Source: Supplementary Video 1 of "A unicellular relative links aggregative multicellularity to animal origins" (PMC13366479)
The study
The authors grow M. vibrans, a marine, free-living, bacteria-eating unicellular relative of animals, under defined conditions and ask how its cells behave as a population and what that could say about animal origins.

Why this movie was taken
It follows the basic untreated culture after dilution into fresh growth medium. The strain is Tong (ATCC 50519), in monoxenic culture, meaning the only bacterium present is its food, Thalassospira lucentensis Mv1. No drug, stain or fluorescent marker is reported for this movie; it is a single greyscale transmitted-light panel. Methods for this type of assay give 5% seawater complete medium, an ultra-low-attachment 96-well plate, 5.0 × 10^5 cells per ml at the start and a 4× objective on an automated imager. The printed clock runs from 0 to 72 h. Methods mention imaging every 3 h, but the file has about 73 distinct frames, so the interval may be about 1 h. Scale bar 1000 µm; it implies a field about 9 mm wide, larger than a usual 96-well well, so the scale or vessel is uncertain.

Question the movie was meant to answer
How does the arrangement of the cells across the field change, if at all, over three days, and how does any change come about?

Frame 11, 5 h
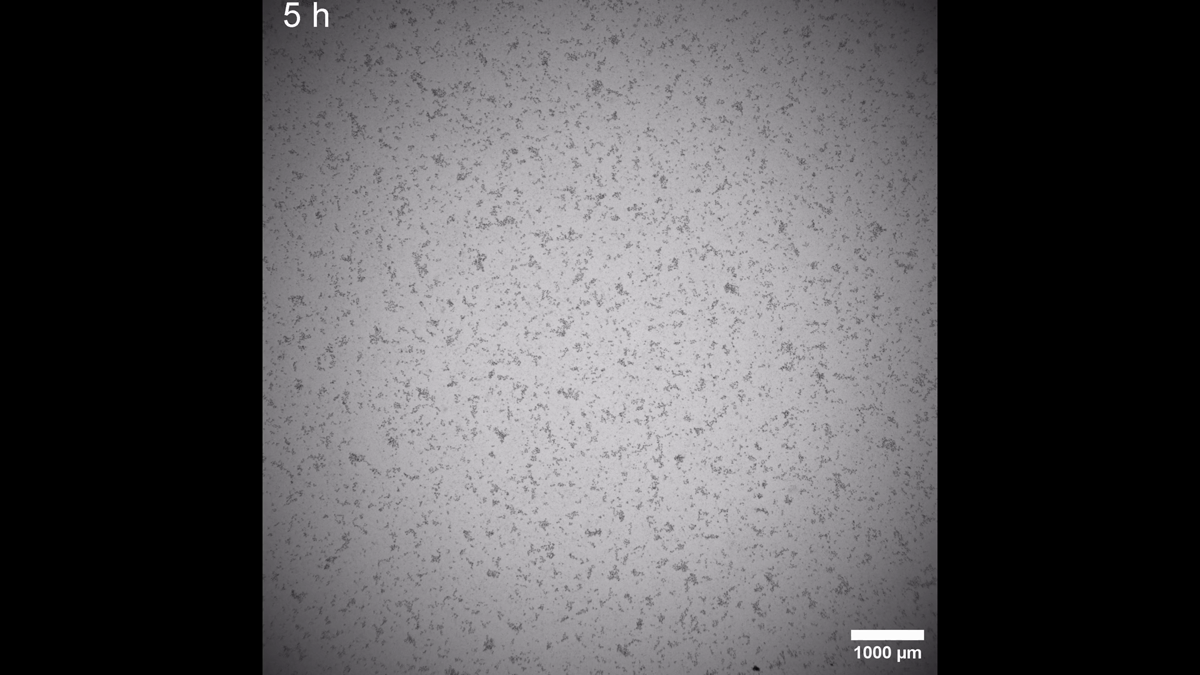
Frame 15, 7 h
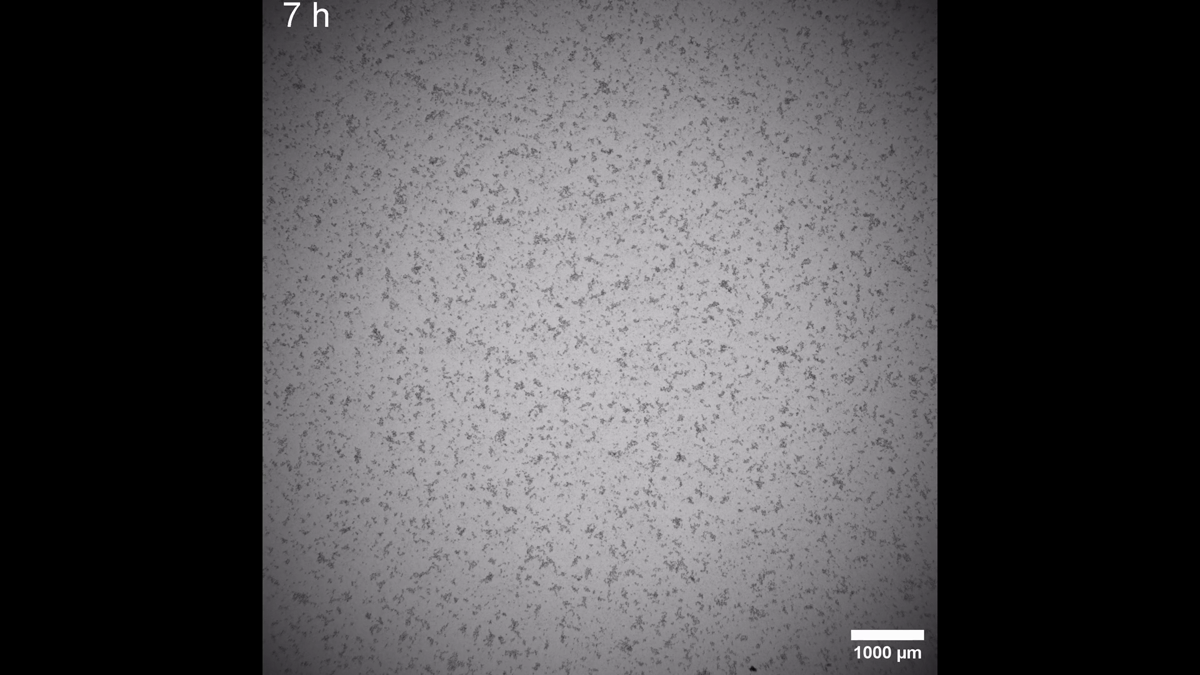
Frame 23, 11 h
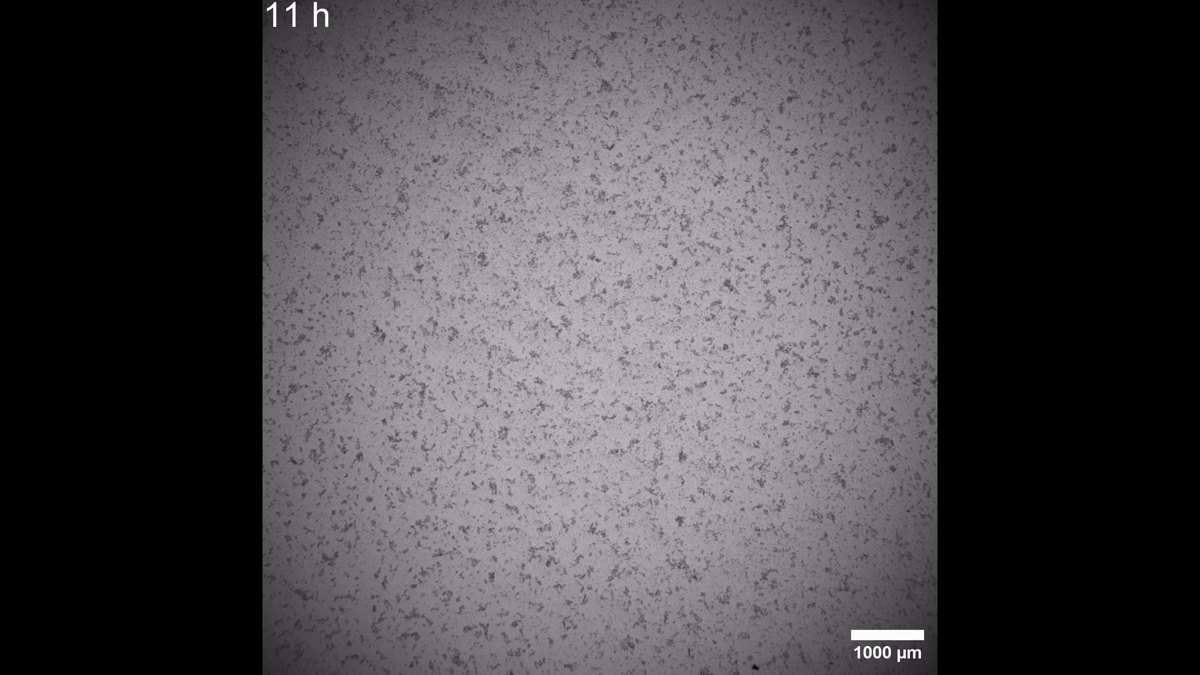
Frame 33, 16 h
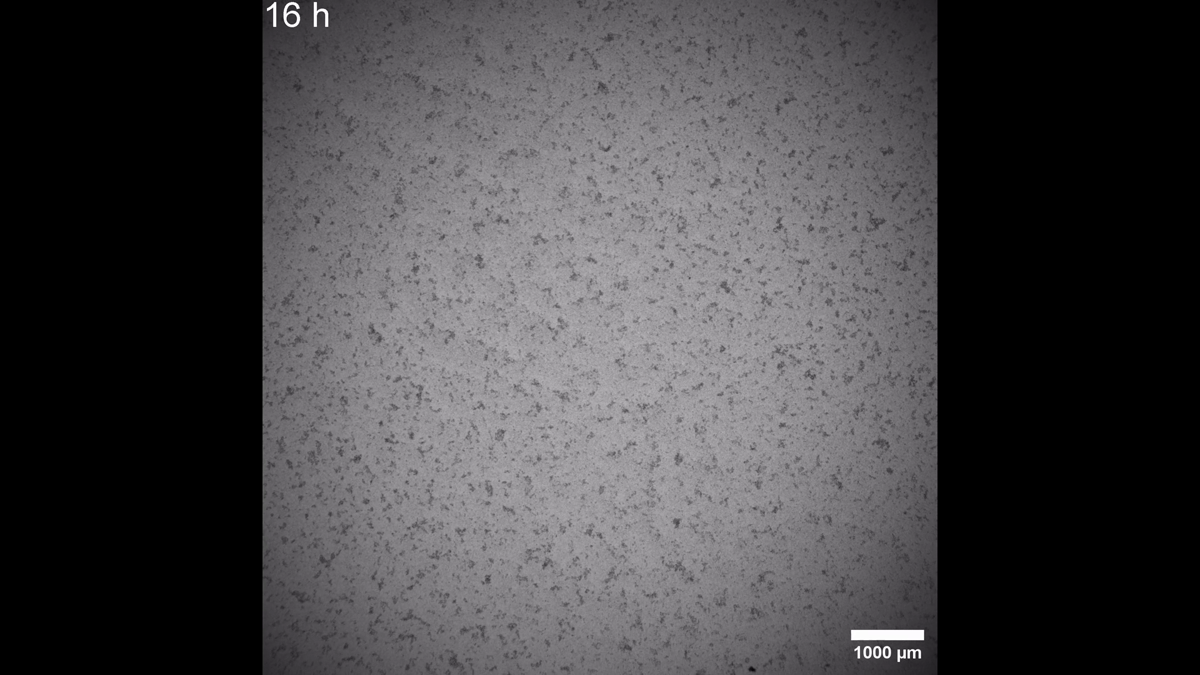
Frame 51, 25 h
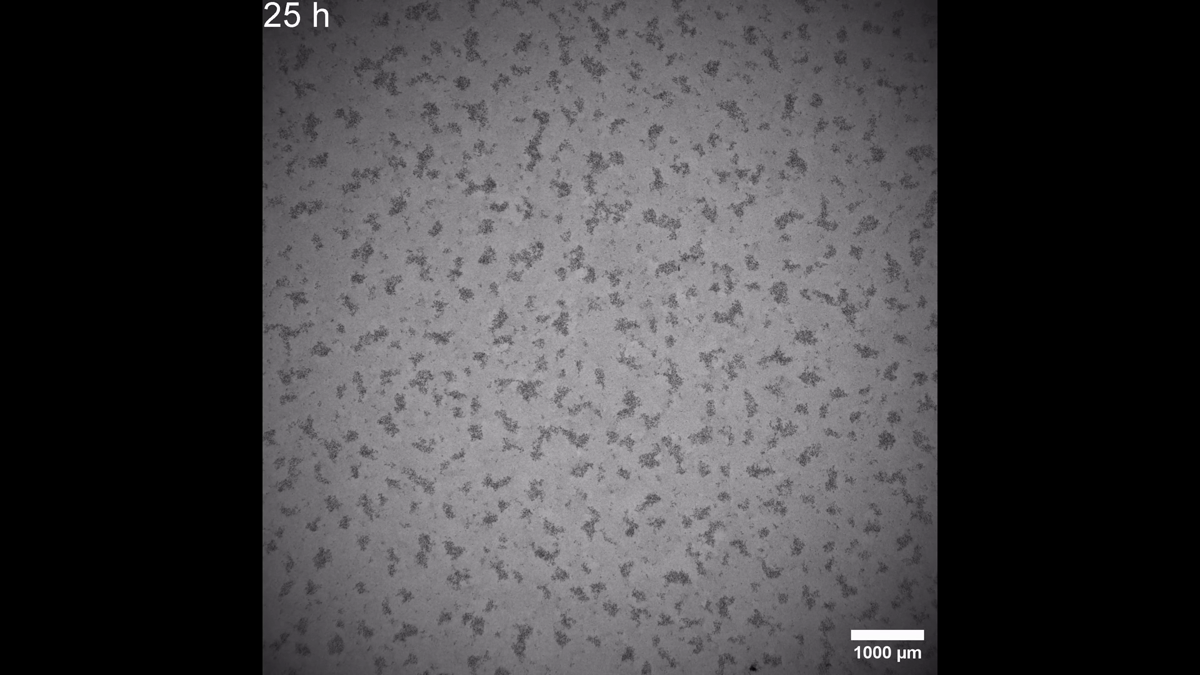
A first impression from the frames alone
Release coincides with the turning point in medium opacity, so bacterial food may set the clock. The earlier measurements found that the medium dims until about 19-20 h and then clears, and the release falls at that turning point. The notes also report that the authors' aphidicolin-treated culture regroups at about the same hour, so the timing does not seem to need DNA replication in Ministeria. Established knowledge: growing bacteria scatter light and grazers can clear them. Inference: a drop in prey, a bacterial product or depleted oxygen triggers release, rather than the cell cycle. Lamp drift could imitate the opacity change.

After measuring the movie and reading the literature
Clumps stall in cloudy medium, then move again
In all three finely timed movies where the medium clouded strongly, visible clumps of this single-celled relative of animals stayed largely in place for roughly seven to ten hours and began rearranging again within one or two hours of the clouding reversing; the cause is untested.

What is missing comes first: these movies include no bacteria-only or empty well, no dose series and no oxygen reading, so the cause cannot be tested here. What can be tested is timing.

In the main movie cells rearrange freely for about 6 h while the medium darkens. By 10 h the visible clumps stay put: after removing stage jitter, patterns 2 h apart correlate at 0.95 until 18 h. Darkening bottoms out at 19-20 h. At 20 h the lower right has rearranged and the upper left has not; by 21 h the whole field has, and coarsening begins. The first reader's coincidence is confirmed, and what precedes it is a standstill.

The same pairing of turn and release occurs in 3 of 3 finely timed movies that dim strongly. With aphidicolin, minimum and release stay at 19-20 h. In L27 with T. lucentensis they come at 14-18 h, starting from opposite corners. Xenic L27 barely darkens and has no early standstill. The 60-day movie, same strain and food as the main one, darkens more and shows no obvious clumps until after 24 h, too coarsely sampled to time.

Several results limit this. The first two movies may share a plate. The aphidicolin standstill is weaker (0.75-0.83) and shows no front, so part-field release is 2 of 3. High correlation also returns late, as aggregates mature in clearing medium. Clumps lose contrast while still, and single cells are not resolved. The local link between brightening and release held in L27, with weaker same-sign values at other steps, and failed in the main movie. Clearing may be partly a result of clumping.

The interpretation is partly supported. Timing follows the medium more than a fixed hour, and Ministeria replication seems unnecessary if the authors' block is complete. A fall in prey is unlikely as trigger: release comes near maximal cloudiness, and the paper reports bacteria rising with small aggregates and dropping after large ones. Its RNA-read figure is equivocal at 24 h, down in two cultures and up in two. A condition of active bacterial growth fits best (0.6); oxygen is one candidate (0.25), with a bacterial product, pH or adhesion as alternatives.

The source paper sets bacterial counts against aggregation, but in the passages I read does not describe opacity, standstill or part-field release; its main and Extended Data images were not available. The nearest other paper opened, on Dictyostelium, has low oxygen speeding cells up. New here is the timing pattern in M. vibrans with T. lucentensis. Oxygen at the well floor, across bacterial doses and fill depths with empty and bacteria-only wells, would decide.

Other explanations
1. Release causes the clearing: clumping gathers scattering matter and opens gaps. For: same interval; V8 released tiles brighten more. Against: mean intensity also turns; in V1 still-held tiles slow their dimming (-0.018 to -0.006 per step) and in V8 the best-held tiles already brighten (+0.011), though within the same interval. Does not explain the earlier standstill. 0.2 as sole reason; may contribute.
2. Intrinsic Ministeria programme of about 18-20 h. For: paper reports aggregation after about 18 h in all replicates. Against: V3 (same strain and food) later than 24 h; V8 earlier (other strain). 0.12.
3. Plate handling or stage shake. For: V1 and V2 may share a plate, both release near 20 h, and V2 shows no front. Against: V8 at 14-18 h; part-field release in 2 of 3; correlation stays low and coarsening continues for hours. 0.05.
4. Lamp or exposure drift. For: dimming in V1 is multiplicative; no empty-well control. Against: different minima (4, 14, 19-20, about 24 h) and depths (0.92 to 0.47), patchy opacity in V3. 0.03.
5. Within the bacterial family, a stationary-phase product, pH, viscosity or loss of surface adhesion fits as well as oxygen: 0.35 of the 0.6.
6. Fixed camera pattern mimicking standstill: rejected; the pattern shifts with stage jitter and decorrelates at release.

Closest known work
NEAREST OPENED: PMC13366479 (source): same cultures, bacterial counts set against aggregation, aphidicolin result. Left as new: the standstill, its end at the opacity turn in 3 of 3, and part-field release in 2 of 3.
PMC8378850 (opened at passages): Dictyostelium self-generated hypoxia gives a cell ring moving about 1 um/min. Same: oxygen governs collective movement. Differs: low oxygen raises motility, cells consume the oxygen themselves, and it was measured.
Listings only, not opened: PMC8650612 (Dictyostelium aerotaxis); PMC3873275 (reversible locomotory arrest in anoxic C. elegans); PMC3870316 and PMC13171883 (Capsaspora aggregation and lipid cues); PMC3463246 (bacterial lipid induces S. rosetta rosettes).
Seven searches were made; absence means absence from these.

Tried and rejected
Raw frame correlation: misleading, stage jitter gave 0.12 where registration gives 0.95. Local clearing leading release in V1: failed on mean intensity and on control steps. A general transmission threshold: post hoc in three movies, not claimed as a law. Front in V2: looked for, not found. Front speed: one intermediate time point per movie and a doubtful scale bar. V3 as a timed replicate: 12-h sampling. Earlier statement that the V7 contrast is confounded by strain: corrected, V7 and V8 are both L27; the bacteria differ. Drop in prey as trigger: unlikely.

